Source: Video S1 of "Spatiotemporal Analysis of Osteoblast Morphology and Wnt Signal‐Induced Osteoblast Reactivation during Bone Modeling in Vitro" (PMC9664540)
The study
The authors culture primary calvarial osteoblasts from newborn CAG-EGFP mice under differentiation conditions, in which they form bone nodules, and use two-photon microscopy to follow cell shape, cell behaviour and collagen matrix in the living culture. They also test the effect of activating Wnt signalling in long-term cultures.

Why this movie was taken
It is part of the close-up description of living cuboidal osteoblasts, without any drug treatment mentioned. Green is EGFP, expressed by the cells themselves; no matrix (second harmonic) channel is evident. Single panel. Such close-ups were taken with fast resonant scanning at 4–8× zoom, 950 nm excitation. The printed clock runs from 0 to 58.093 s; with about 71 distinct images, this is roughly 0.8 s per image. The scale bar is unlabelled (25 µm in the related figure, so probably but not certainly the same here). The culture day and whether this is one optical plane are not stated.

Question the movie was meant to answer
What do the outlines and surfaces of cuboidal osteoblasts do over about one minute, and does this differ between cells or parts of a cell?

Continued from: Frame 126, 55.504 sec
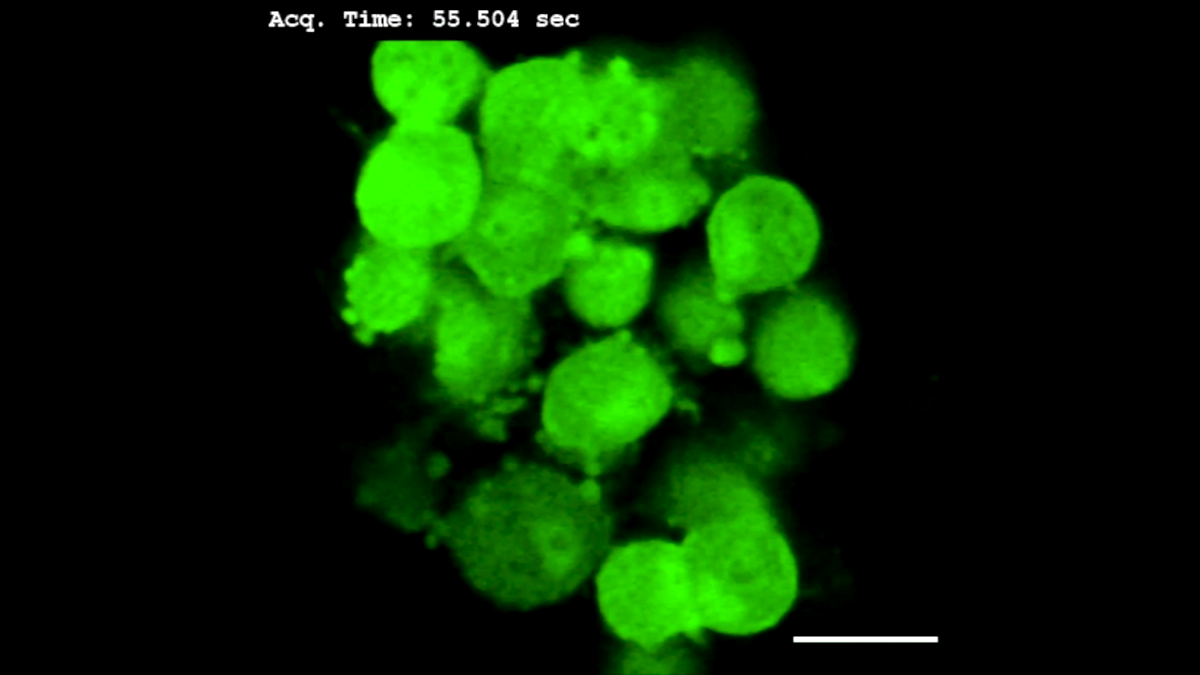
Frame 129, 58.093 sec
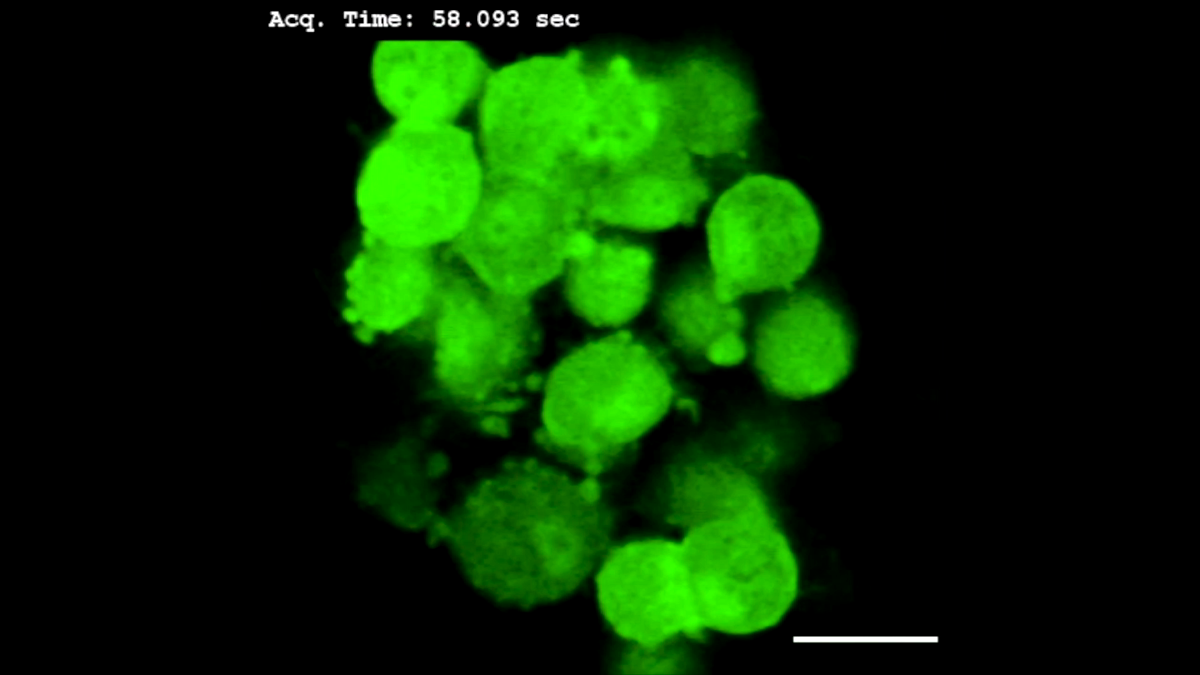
The small, dim osteoblast's newest bleb has passed from fast inflation to a near-stall: it stays about 6 µm wide if the bar is 25 µm, but changes from an oval into a teardrop tapering toward the cell body. That taper makes attachment more likely, although its neck could also have come into focus. The slowdown fits falling driving pressure or a cortex re-forming under the membrane.

The dim polygonal cell's upper border, which carried one or two knobs, now bears a row of small bumps, probably several local cortical failures, though a slight focus shift could reveal them too. The rightmost cell and the lower-right pair remain smooth, and the hooked projection beside the large central cell persists.

Over the minute, then, blebbing differs between cells and between patches of one cell. Several cell sections end slightly narrower than they began; the rightmost cell's edge has also blurred, so it has probably shifted a little out of plane, but some volume loss cannot be excluded. Prompt, repeated retraction fits living, dynamic blebbing better than apoptosis, in which blebs retract more slowly in human embryonic stem cells (PMC6414319). No death marker is present, laser stress cannot be excluded, and the movie does not show what the blebs do for bone formation.

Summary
Osteoblasts in this cluster repeatedly push out and pull back small EGFP-filled protrusions that behave like blebs, while their bodies largely keep their shape and place. In other animal cells, pressure drives cytoplasm out where the actomyosin cortex weakens or detaches, and a rebuilt cortex retracts it (PMC3989058); that is the probable mechanism here, though neither actin nor membrane is labelled.

The rightmost cell bulges at about 4 s, carries a blunt finger at 14.5 s, shrinks it to a slight corner by 29 s and is smooth by 43.6 s. If the bar is 25 µm, its tip advances at about 0.4 µm/s and returns at about 0.13 µm/s. The upper-left cell's cone grows from about 24 s and is gone by 51.4 s. The brighter round cell at lower right bulges at about 30 s and is smooth by 51.4 s. The elongated upper cell blebs twice at one tip, before about 20 s and again from 35 s. The small cell right of centre inflates a large new bleb between 52 and 55.5 s, still present at 58.1 s. Thin projections beside the large central cell change shape but persist, so a second, possibly actin-supported, protrusion type is likely.

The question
The movie partly answers the question. Osteoblast surfaces are dynamic within seconds: protrusions inflate within about 3–6 s, often stall, and complete a cycle in roughly 20–25 s in the clearest examples, with a slower one near 36 s. Activity differs between cells and between patches of one cell. The frames at 0, 14.5, 36.3 and 51.4 s show this best: the rightmost and lower-right cells complete cycles at different times, while the round cell above the rightmost one stays mostly smooth. The cell at the left margin keeps knobs on its outer border throughout, though individual beads come and go. Apparent single-plane imaging leaves some appearances in dim cells ambiguous, and the movie cannot establish mechanism, function or whether laser exposure contributes. A companion three-dimensional movie from the study shows rounded knobs together with pointed and ribbon-like projections over many cells, so this plane probably samples a wider activity.

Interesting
1. The small cell right of centre blebs at successive, overlapping sites: left, sinking from about 10 s; right, from about 14 s and nearly level by 51 s; then below at 52–58 s. Displaced cytoplasm might feed the next bleb, or cortical weak spots might arise independently. The sequence is fairly certain, the coupling speculative. Fast volumetric imaging with a cortical actin reporter, plus local laser ablation of the cortex, could test it.

2. The left-margin cell renews beads along its outer, cell-free border, and the elongated upper cell reuses one tip. Some patches of cortex may be persistently weak, or contact with neighbours may suppress blebbing elsewhere. I am moderately sure of the pattern; two cells are weak evidence. Mapping blebs against contacts and ezrin in many cells would test this.

3. Thin, hooked projections persist beside short-lived blebs, and a pointed spike appears between the two upper-left cells from about 36 s as a bulge there fades. They may be filopodia or retraction fibres; their distinct behaviour is fairly clear, their identity is not. Membrane and actin labels, with myosin II or Arp2/3 and formin inhibitors, could separate them.

